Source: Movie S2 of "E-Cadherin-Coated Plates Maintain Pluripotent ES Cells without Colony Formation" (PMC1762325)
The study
The authors coat polystyrene dishes with E-cad-Fc, a fusion of the extracellular domain of mouse E-cadherin (a calcium-dependent cell-cell adhesion molecule) and an IgG Fc domain. They grow feeder-free mouse ES cells on it and compare them with cells on conventional gelatin, testing adhesion, morphology, growth, undifferentiated state and pluripotency.

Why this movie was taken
It is the E-cad-Fc half of a pair; Movie S1 shows the same cell line on 0.1% gelatin. The cells are EB3 mouse ES cells, filmed by time-lapse video microscopy. There is one panel, in greyscale, with no fluorescent marker described; the image looks like phase contrast (bright halos around cells), though the paper does not state the optics for the movie. Frame interval, total duration, scale and LIF concentration are not given for the movie, and no clock or scale bar is visible in the first and last frames.

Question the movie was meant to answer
How do ES cells on an E-cad-Fc-coated surface behave over time, in shape, movement and position relative to one another?

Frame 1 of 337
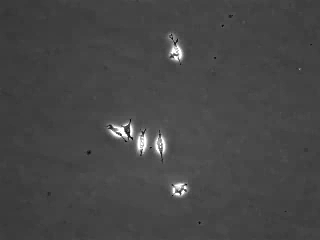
Mouse ES cells normally hold one another through E-cadherin: its extracellular domains bind their like on the neighbouring cell in the presence of calcium, while its tail connects through β- and α-catenin to cortical actin. On gelatin, where cells attach mainly through integrins and adsorbed matrix proteins, this cohesion typically keeps ES cells together in compact, smooth-edged colonies that start flat and may dome as they grow. Here the dish itself presents the E-cadherin ectodomain, so each cell can form a cadherin-type adhesion with the floor as well as with a neighbour. The experiment asks how cells behave when substrate and sister cells offer the same ligand: whether they spread, migrate, and stay apart or cluster after meeting or dividing.

At the start the cells are already attached and polarised, at very low density. About six are in view, mostly single; two lie close together, and whether they have a true junction can't be resolved. Two cells are spindles with a process at each end, and others extend several short arms, so the cytoskeleton is pushing out and anchoring protrusions without needing a neighbour. The strong phase halos suggest that several bodies remain thick, with adhesion probably concentrated in the thin, dark processes. Cadherin binding to the coat is the likely anchor, but this frame cannot exclude integrin contributions, and motility is still unknown.

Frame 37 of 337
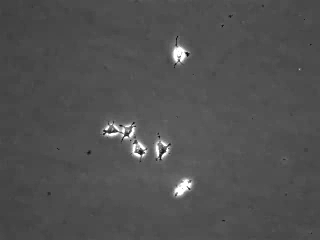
The lone cell below the central group, nearest its fourth member, appears to go through mitosis. It keeps its arms until frame 16, is a smooth, very bright sphere by 19, elongates by 25, and regrows short processes by 31 to 37. Mitotic cells usually dismantle much of their adhesion and stiffen the cortex to round up, then respread after cytokinesis. Here the cell stays in place, so some attachment to the coat probably persists. Two daughters are likely, but the bright halo hides any boundary between them.

The other cells continually replace their arms. Both spindles become multi-armed, and the darker, less refractile bodies in the central group suggest flattening. Displacement is modest, so the cells mostly probe and reshape rather than travel far. The close pair stays linked by a narrow connection, and a third cell comes close to it, yet they do not compact into a dome. Adhesion to the floor may be competing with cell-cell cohesion, but low density and early timing could also explain this.

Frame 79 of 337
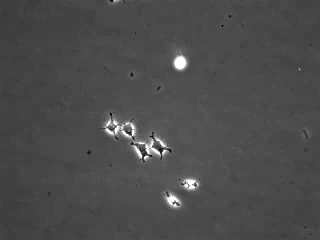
The suspected division is now confirmed: by frame 51 the cell has resolved into two daughters, and by 58 they are separate bodies, each with its own arms. They then move further apart and elongate instead of staying joined as a two-cell colony. Fresh grip on the coated floor probably lets each daughter pull away, although crawling after division can separate sisters on other substrates too.

Contacts in the central group prove reversible. The original pair loses its clear bridge by 51 to 58 and draws close again by 79. The third and fourth cells meet around 55 to 64, then a narrow gap reopens between them. The cells touch without compacting, as if junctions fail to mature while cadherin is also engaged below; actin-driven pulling may contribute.

The upper cell shifts toward this group behind a forked leading process, trailing a thin strand that probably marks lingering rear adhesion. It advances about one and a half rounded-cell diameters by frame 73, then draws in its leading arm and slips back by half a diameter as it rounds up, as if its rear anchor held while the front let go. By 79 it has become a bright sphere with almost no arms, suggesting mitotic entry, though detachment or death remains possible until daughters appear.

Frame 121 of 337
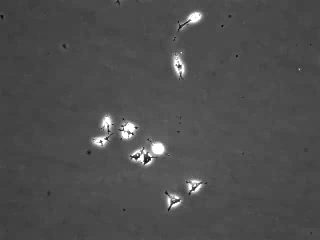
A wave of division passes through the cells, so growth continues on the coat without a compact colony. The upper sphere was mitotic: it yields two daughters by frame 93, and by 107 they are well apart. One keeps travelling away, its body ahead of a long process pointing back toward its sister, probably a rear attachment slow to release.

All four central cells then round up: the third by 100, the original pair together by 107, the fourth by 121. Such close timing suggests shared ancestry, perhaps sister cells, though lineage is unknown. The fourth keeps thin strands, probably retraction fibres holding it to the floor and guiding respreading.

Separation varies. One of the original pair gives two bodies whose arms still meet; the other remains one bright, many-armed mass, probably unresolved daughters. The third cell's daughters stay side by side. The earlier-born lower sisters remain neighbours but distinct, now three-armed. Floor adhesion thus permits separation without enforcing it immediately.

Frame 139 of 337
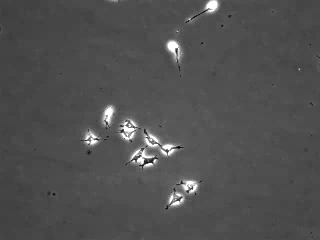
The division wave finishes here: each of the six original cells has now divided once, giving twelve. The fourth cell stays spherical, elongates from frame 124 to 130, and by 133 is two daughters already flattening. By 139 they have stretched end to end, still touching but pulling outward with long arms. This quick respreading suggests that retained anchors and fresh binding to the coat restore grip soon after cytokinesis. The bright, many-armed mass is confirmed as two daughters, which remain pressed together, whereas the neighbouring sisters lose their arm contact and one leaves fragments of its process behind.

The two upper sisters now migrate with thick, rounded bodies ahead of thin tails. The farther one's tail end lets go and follows it; the nearer one's body moves up the same way while its tail tip lags. Probably rear contractility works against slow-releasing adhesions, whether cadherin or integrin. The lower sisters keep reshaping beside each other without compacting.

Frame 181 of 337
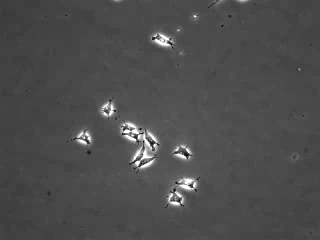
The cells are between divisions now: none rounds up, and all their activity goes into spreading, crawling and exchanging contacts. The fourth cell's daughters pull apart by frame 146. One drifts outward and becomes a flat, multi-armed single cell; the other moves closer to the pressed-together pair. That pair stays side by side, but each keeps its own outline and arms, so contact lasts without the sisters merging into a dome.

Two tailed migrants change mode. The one beside the pair elongates by 160 and is compact and many-armed by 174. The nearer upper sister flattens from 174 and has drawn in most of its tail by 181, leaving specks along its former path, probably torn-off membrane and adhesion remnants. New grip under the body probably replaces reliance on the rear anchor. The farther sister has largely left view.

Five cells from three mothers now lie close together, still spindly and distinct. Weak cohesion therefore looks less like a mere lack of neighbours, though density remains low.

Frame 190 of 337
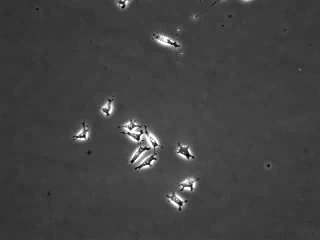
The five-cell cluster loosens while its members stay neighbours, because each cell keeps remodelling its own grip on the floor. The two parallel spindles lose their V arrangement and by frame 187 lie side by side with a clear gap between their bodies. The two stubbier cells beside them also separate along much of their length, one becoming many-armed by 190. Contact now runs mainly through process tips: the remaining spindle stretches at both ends and by 190 its far tip meets a neighbour's. Thin membrane contacts could be hidden by the halos, but broad, tightening junctions are not forming.

Probably actin-driven protrusion and traction on the coat outcompete the cortical pull needed to widen a cell-cell contact. Solitary cells behave likewise: one withdraws its long arm and extends another in a new direction, and the lower sisters shorten the arms between them. The nearer upper sister elongates again, so its flattening was temporary. No cell rounds for division.

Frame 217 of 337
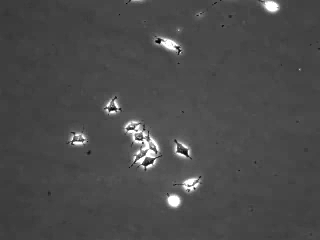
A second round of division is probably beginning. One of the lower sisters, born in the movie's first division, crawls and reshapes until frame 214, then becomes a smooth, bright sphere by 217 with one thin strand left, probably a retraction fibre. Earlier spheres like this produced daughters, but none are visible yet. Its sister is thicker and brighter, still with a long process, and may follow. The earliest-born cells lead, as expected if each cell keeps its own cycle clock on the coat.

The loosening of the five-cell cluster reverses. The parallel spindles touch at their lower ends by 199, then broaden; the neighbouring spindle shortens by 208 and re-extends by 217, leaving all five in an almost continuous chain. Junctions may be strengthening, but separate outlines and outward arms show that floor traction still resists compaction.

The upper sisters differ in travel. The nearer stays bipolar and almost stationary, so elongation does not guarantee movement. The farther, whose body had skirted the field's edge, crawls back into view by 205 to 217. Since about frame 109 it has covered roughly eight rounded-cell diameters, leaving a detached strand and specks behind it, so single cells can range far on this surface.

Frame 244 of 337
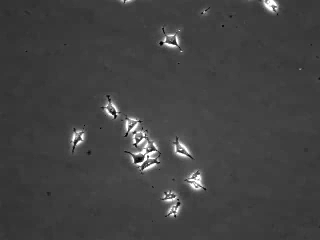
The second round of division is confirmed: both lower sisters divide, giving four cells from one founder. The sphere cleaves by frame 226, and its daughters regrow arms by 231. The other sister withdraws its long process, rounds by 226, is two-lobed by 235 and respreads as two by 244. Their near-synchrony, roughly 200 frames after the mother divided, fits inherited cycle timing and strengthens the idea that the earlier wave involved related cells. Another mouse ES line filmed on E-cad-Fc had a median cycle of 16 hours [PMC4320234]; if these cells are similar, a frame spans about 5 minutes, and because the picture changes only every third frame, each new view comes about 15 minutes after the last.

One new pair touches mainly through arms, while the other remains closely apposed; neither has yet dispersed.

The five-cell chain keeps its contacts without rounding into a dome. Its two lower cells stay side by side while one pulls out a long arm, and the top cell reaches toward an approaching single cell, their tips nearly meeting. Cohesion and floor traction probably remain in balance. The nearer upper sister loses its spindle shape and spreads several arms.

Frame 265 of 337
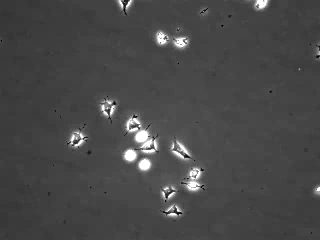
The second division round reaches the cluster, and mitosis breaks up the chain that crawling cells had kept intact. All five members are spread and touching at frame 261, but by 265 three are smooth spheres, probably mitotic, although no daughters have appeared yet. The two lower cells, previously side by side, round up with a gap between them. Many epithelial cells keep E-cadherin junctions while dividing, but some, such as the pseudostratified epithelium of the fly, lower E-cadherin as they round [PMC7132200]; here the contacts look weak, and each cell probably retracts onto its own floor anchors. One sphere keeps a thin strand.

The nearer upper sister rounds by 251, cleaves by about 258 and becomes two separated bodies by 265, so its multi-armed shape came just before division. Her farther sister, now at the field's edge, loses its arms and rounds by 253, within a picture or two of her although they have been far apart for over 100 frames; close timing therefore does not need contact. It regrows arms from 265. From birth to rounding, the upper sisters took about 170 frames and the rounding cluster cells nearly 160, against 190 to 200 for the lower sisters, so cycle length varies between families.

The lower four daughters disperse: one pair opens a clear gap, the other loosens. The approaching single cell never joins the chain.

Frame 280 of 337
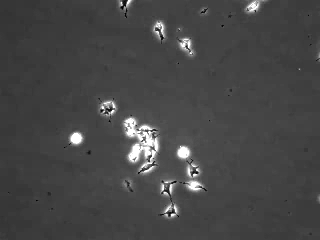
Mitosis refills the cluster rather than scattering it, so the break in the chain I described was temporary. The three spheres were mitotic, and the top cluster cell joins them by frame 270. The lower right sphere lengthens first, by 273, and has two armed daughters by 277. The upper two cleave around 275, and the lower left is two-lobed by 277 to 280. The fifth member, triangular, never rounds, and respreading daughters press against it on both sides. About nine cells now crowd together, but whether they have real junctions or only lack space is hidden by halos. One daughter already stretches outward as a separate spindle, so floor grip probably returns within a few frames of cleavage.

Two cells outside the cluster round up by 280, one keeping a thin strand; both are probably entering mitosis. The upper sister's daughters briefly touch arms at 270, then separate and elongate. Among the lower four, one pair reconnects through a thin arm while the other separates, so contacts there remain exchangeable.

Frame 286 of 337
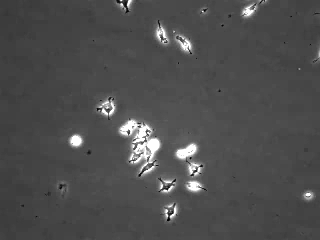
The division round goes on, and the cluster's last holdout probably joins it. A smooth, bright sphere stands on the cluster's outer side by frame 286, where a brighter, elongated body lay at 283. It is most likely the fifth member, which I had described as never rounding, though crowding makes its identity uncertain. The daughters around it keep respreading: the lower-left pair loses its smooth two-lobed form and regrows arms, and the upper-left pair follows more slowly. Cortical softening after mitosis probably lets actin protrusions rebind the coat, so the cluster grows as separate, armed cells without doming.

Outside it, the sphere near the lower four lengthens by 283 and is two-lobed by 286, confirming mitosis. The other sphere stays uncleaved and loses its visible strand, yet hardly moves, so unseen anchors beneath it probably remain.

Among the lower four, the linked pair loses its thin arm by 283, then both cells reshape across a gap, again a reversible contact.

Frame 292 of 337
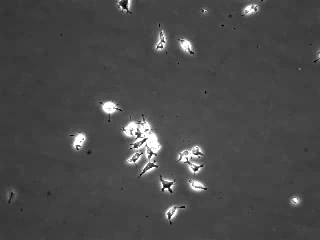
The late divisions move into cytokinesis and respreading, and each cell regains its grip on the floor within a few frames. The sphere near the lower four has become two flat, armed daughters by frame 292. One flattens by 289 while its sister is still bright and rounded, so adhesion recovers at slightly different rates even between sisters. They stay adjacent, close to a neighbour's arm, but keep distinct outlines.

The isolated sphere lengthens by 289 and grows short processes by 292, which supports mitosis although two daughters are not yet resolved. The cluster's outer sphere lengthens by 292, strengthening the case that it too is dividing. The flat cell just outside the cluster draws its body into a bright, rounded mass while keeping thin strands, probably mitotic entry with retraction fibres left on the coat.

Within the cluster, the lower-left daughters become separate spindles with a gap, while the upper cells close theirs. Respreading therefore loosens some contacts and renews others, still without doming.

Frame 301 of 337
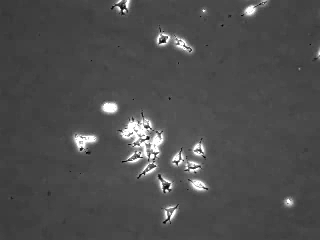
The second division round nears its end, and newborn sisters now part to very different degrees. The isolated sphere was mitotic: by frame 298 its daughters are two elongated bodies set at an angle, still joined at one end at 301. The cluster's outer sphere also divides, giving two armed daughters by 298 to 301 that stay among the crowd. By contrast, the sisters born near the lower four open a clear gap by 295 and keep it, each becoming a three-armed cell. Separation probably depends on how soon each sister's new floor traction outpulls the remaining contact, with crowding a further constraint.

The flat cell outside the cluster withdraws its visible strands by 295, holds as a smooth sphere through 298, and lengthens by 301, as expected in anaphase or early cytokinesis; daughters are not yet resolved. It hardly moves, so hidden anchors probably persist.

The upper sister's daughters draw closer without clearly joining. The cluster's cells keep separate arms and do not dome.

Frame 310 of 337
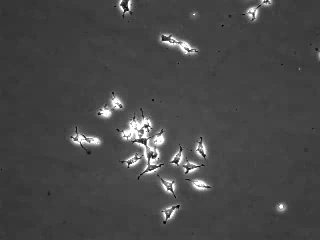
The last clear division of this round finishes, and the cells return to spreading and testing contacts. The sphere outside the cluster was mitotic, as suspected: it is lobed with its first processes by frame 304, two touching daughters by 307, and two armed cells with a gap by 310. Their arms return while the bodies are still thick and bright, so anchorage to the coat probably resumes before full flattening and helps pull the sisters apart.

Separation is not permanent elsewhere. The upper sister's daughters reach toward each other at 304 and lie end to end by 307 to 310. The pair born from the isolated sphere stays in contact, but one flattens and stretches a long arm away.

Within the cluster, a central cell flattens and the upper cells' outlines become clearer. A spindle below joins it through a thin process by 310. Cohesion thus makes slender links and chains, probably because floor traction still opposes compaction into a dome.

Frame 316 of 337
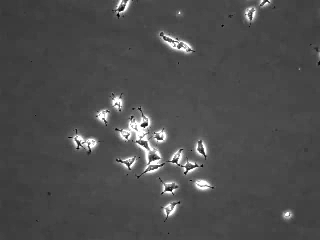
The cells are between divisions again: none rounds up, and the most recent daughters finish regaining their grip on the floor. Within the cluster, several thick bodies flatten, including the cell above the lower spindle, which becomes a broad triangle. The cluster's outer right cell also flattens and shortens its long arm, holding only a thin link to the group. Probably actin-driven spreading is enlarging contact with the coat while leaving cell-cell contacts narrow.

Contacts still vary. The upper sister's daughters align and overlap more along their length by frame 316, so a contact can broaden without doming. The pair born from the isolated sphere stays joined, but one withdraws its long arm by 313, and its sister sends a new arm to about the same place by 316. Both reach a dark mark that has been on the floor since the movie began, so it is not a remnant of the arm; whether it attracts protrusions cannot be told from two contacts. The nearer of the two sisters born beside the lower four reaches toward the cluster's spindle, their tips almost meeting, while its other side nears the arm of one of the lower four. Slender bridges may thus link cells born apart.

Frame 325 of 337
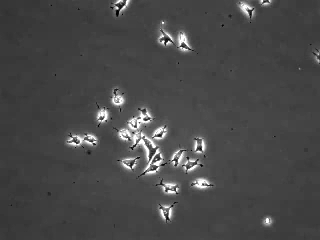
The cells keep trading cell-cell contact for grip on the floor, and even a broadened contact proves temporary. The upper sister's daughters, overlapping at frame 316, slide end to end by 319 and hold only a narrow link at 322; by 325 a gap separates their bodies and one has become a multi-armed triangle. The overlap I noted therefore did not mature into a lasting junction. The isolated sphere's daughters likewise draw out end to end by 322 and part by 325. Probably each cell's actin-driven traction on the coat pulls against a junction with little reinforcement.

The cluster loosens above: its outer right cell loses its thin link and elongates, and a small armed cell becomes distinguishable among the thick bodies. Below, a long flat cell stays alongside the triangular cell and spindle, so a tighter chain persists without doming.

Two cells beside the cluster become compact and bright but keep several arms. They are the sisters born at about frames 304 to 307, and no cell in this movie has rounded again within about 150 frames of its birth, so they are almost certainly contracting, not entering mitosis.

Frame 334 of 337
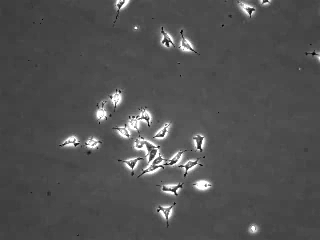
The cells continue to make and break slender contacts, so even late in the movie floor grip keeps them as separate, crawling individuals. The isolated sphere's daughters touch again by frame 328, part by 331 and stand further apart by 334. The upper sister's daughters behave similarly: one reaches its neighbour at 328, then pulls back into a multi-armed form.

The cluster loses and gains links too. Its upper spindle withdraws its free arm by 328 and becomes compact against the long flat cell, while the nearer of the two sisters born beside the lower four stretches inward and meets the chain's tip by 334, linking a cell born outside the cluster to it. Rapid turnover of protrusions probably keeps such junctions too brief to compact.

One of the lower four draws in its arms to become a bright, thick lens with fine strands. It has held this shape for most of the time since about frame 265, flattening a little only near 322, and was born only about 100 frames ago, too recently for mitosis by the cycles seen here. It is probably a contracted, less spread cell, which shows that sisters on the same coat can settle at different degrees of spreading. The two compact cells beside the cluster keep their arms.

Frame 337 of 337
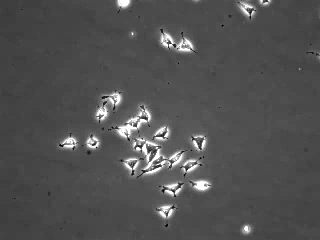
The cells end the movie as they have behaved throughout, crawling separately and testing contacts with thin arms. The two compact cells beside the cluster now flatten and push broad-tipped arms toward each other, so they were contracted rather than entering mitosis. The bright lens-shaped cell regrows an arm too, as expected of temporary contraction. One of the upper sister's daughters plants a dark foot almost against its neighbour, and three upper cluster cells form a chain as the middle one spreads. The lowest cell shortens an arm, leaving a dark spot beyond its tip, probably an adhesion remnant. A tailed cell at the field's edge, an incomer unrelated to the founders as far as can be seen, becomes bright and compact, perhaps for mitosis, but the movie ends too soon.

Through two division rounds, six founders have produced about 22 cells in the open field, plus probably two more at its upper edge from the sister that wandered off, and no fused or domed colony. E-cadherin on the floor probably supports traction that limits cohesion, though proof needs adhesion-blocking tests as well as the gelatin comparison.

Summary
Mouse ES cells normally cohere through E-cadherin, which links neighbours to cortical actin. Here the floor presents the same ectodomain, so each cell can probably pull on the dish as well as on its neighbours. Six founders are attached and armed at frame 1. They constantly replace protrusions, mostly crawl modest distances, and make and break slender contacts. One founder divides by frames 25 to 51. The others divide between about 82 and 133, giving twelve cells that mostly spread and crawl until about 214. One, the farther upper sister, travels roughly eight rounded-cell diameters along the field's edge and back into view. A second round runs from about 217 to 310: cells round up, cleave, and regrow arms within a few new pictures (each is held for three frames). Mitosis breaks the five-cell chain at 265, and crowded daughters refill it by 280. At 337 about 22 founder descendants lie in the open field, and the farther sister has probably given two more at the edge, as expected if all twelve cells divided again without visible loss. Clusters stay flat and loose.

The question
The movie answers the descriptive question clearly: on E-cad-Fc these ES cells live as separate, armed or spindle-shaped, motile individuals. Frames 1 and 181 show the shapes, 107 to 217 the tailed migrants, and 133 to 146 sisters parting. Contacts form and reopen (upper sisters' daughters at 310 and 325), and even crowded neighbours keep distinct outlines (310, 337). Separation is not complete, because chains and close groups persist. Other mouse ES work describes the same scattered, mesenchymal-like shape on this coat [PMC2896937].

The gelatin movie sharpens the contrast. Its starting density is as low, yet the cells form smooth-edged patches in which individual outlines disappear. Patches brighten and contract, then flatten back into one outline (one near frames 40 and 226), and almost no cell leaves; one does at about 235 to 250. Those patches are flat too, so the difference is merged against separate outlines, not doming. Low density alone is therefore an unlikely explanation, although each condition is one field. The cause is still only partly answered: floor cadherin competing with cell-cell cohesion fits, but integrin adhesion and halo-hidden junctions remain possible and need blocking tests. Pluripotency is not reported here.

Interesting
First, mitotic cells hardly move, and some keep thin strands (frames 121, 217, 265), although they lose most arms and visible neighbour contacts. Integrin focal adhesions are taken apart at mitotic entry [PMC9106588], so floor cadherin may be what remains engaged. I am confident of the behaviour, less so of the molecule. Imaging tagged E-cadherin by TIRF, with calcium removal or blocking antibody during mitosis, would test it.

Second, sisters divide close together. In all six sister pairs the two cells round within 0 to 15 frames of each other (median about 4), whereas randomly paired cells of this round would differ by about 27. The upper sisters round within about 3 frames (250 and 253) though they had been far apart for over 100, so contact is not needed. Intervals from birth to rounding still range from about 150 to 200 frames. Inherited cycle timing is likely, but the families are few and one identity in the crowded cluster is inferred. A median cycle of 16 hours reported on this coat [PMC4320234] would make a frame very roughly 5 minutes. Lineage tracking with a FUCCI cycle reporter and a known frame interval would test it.

Third, migrants drag slow-releasing tails and leave specks and strands behind. Those on the upper sisters' paths were absent before the cells passed, and one on the farther sister's path lasts beyond frame 250, so they come from the cells. Rear adhesions may tear rather than disassemble, perhaps because the immobile Fc ligand cannot be internalised. That mechanism is a guess. Staining trails for E-cadherin and integrin, and inhibiting endocytosis or myosin, would test it.

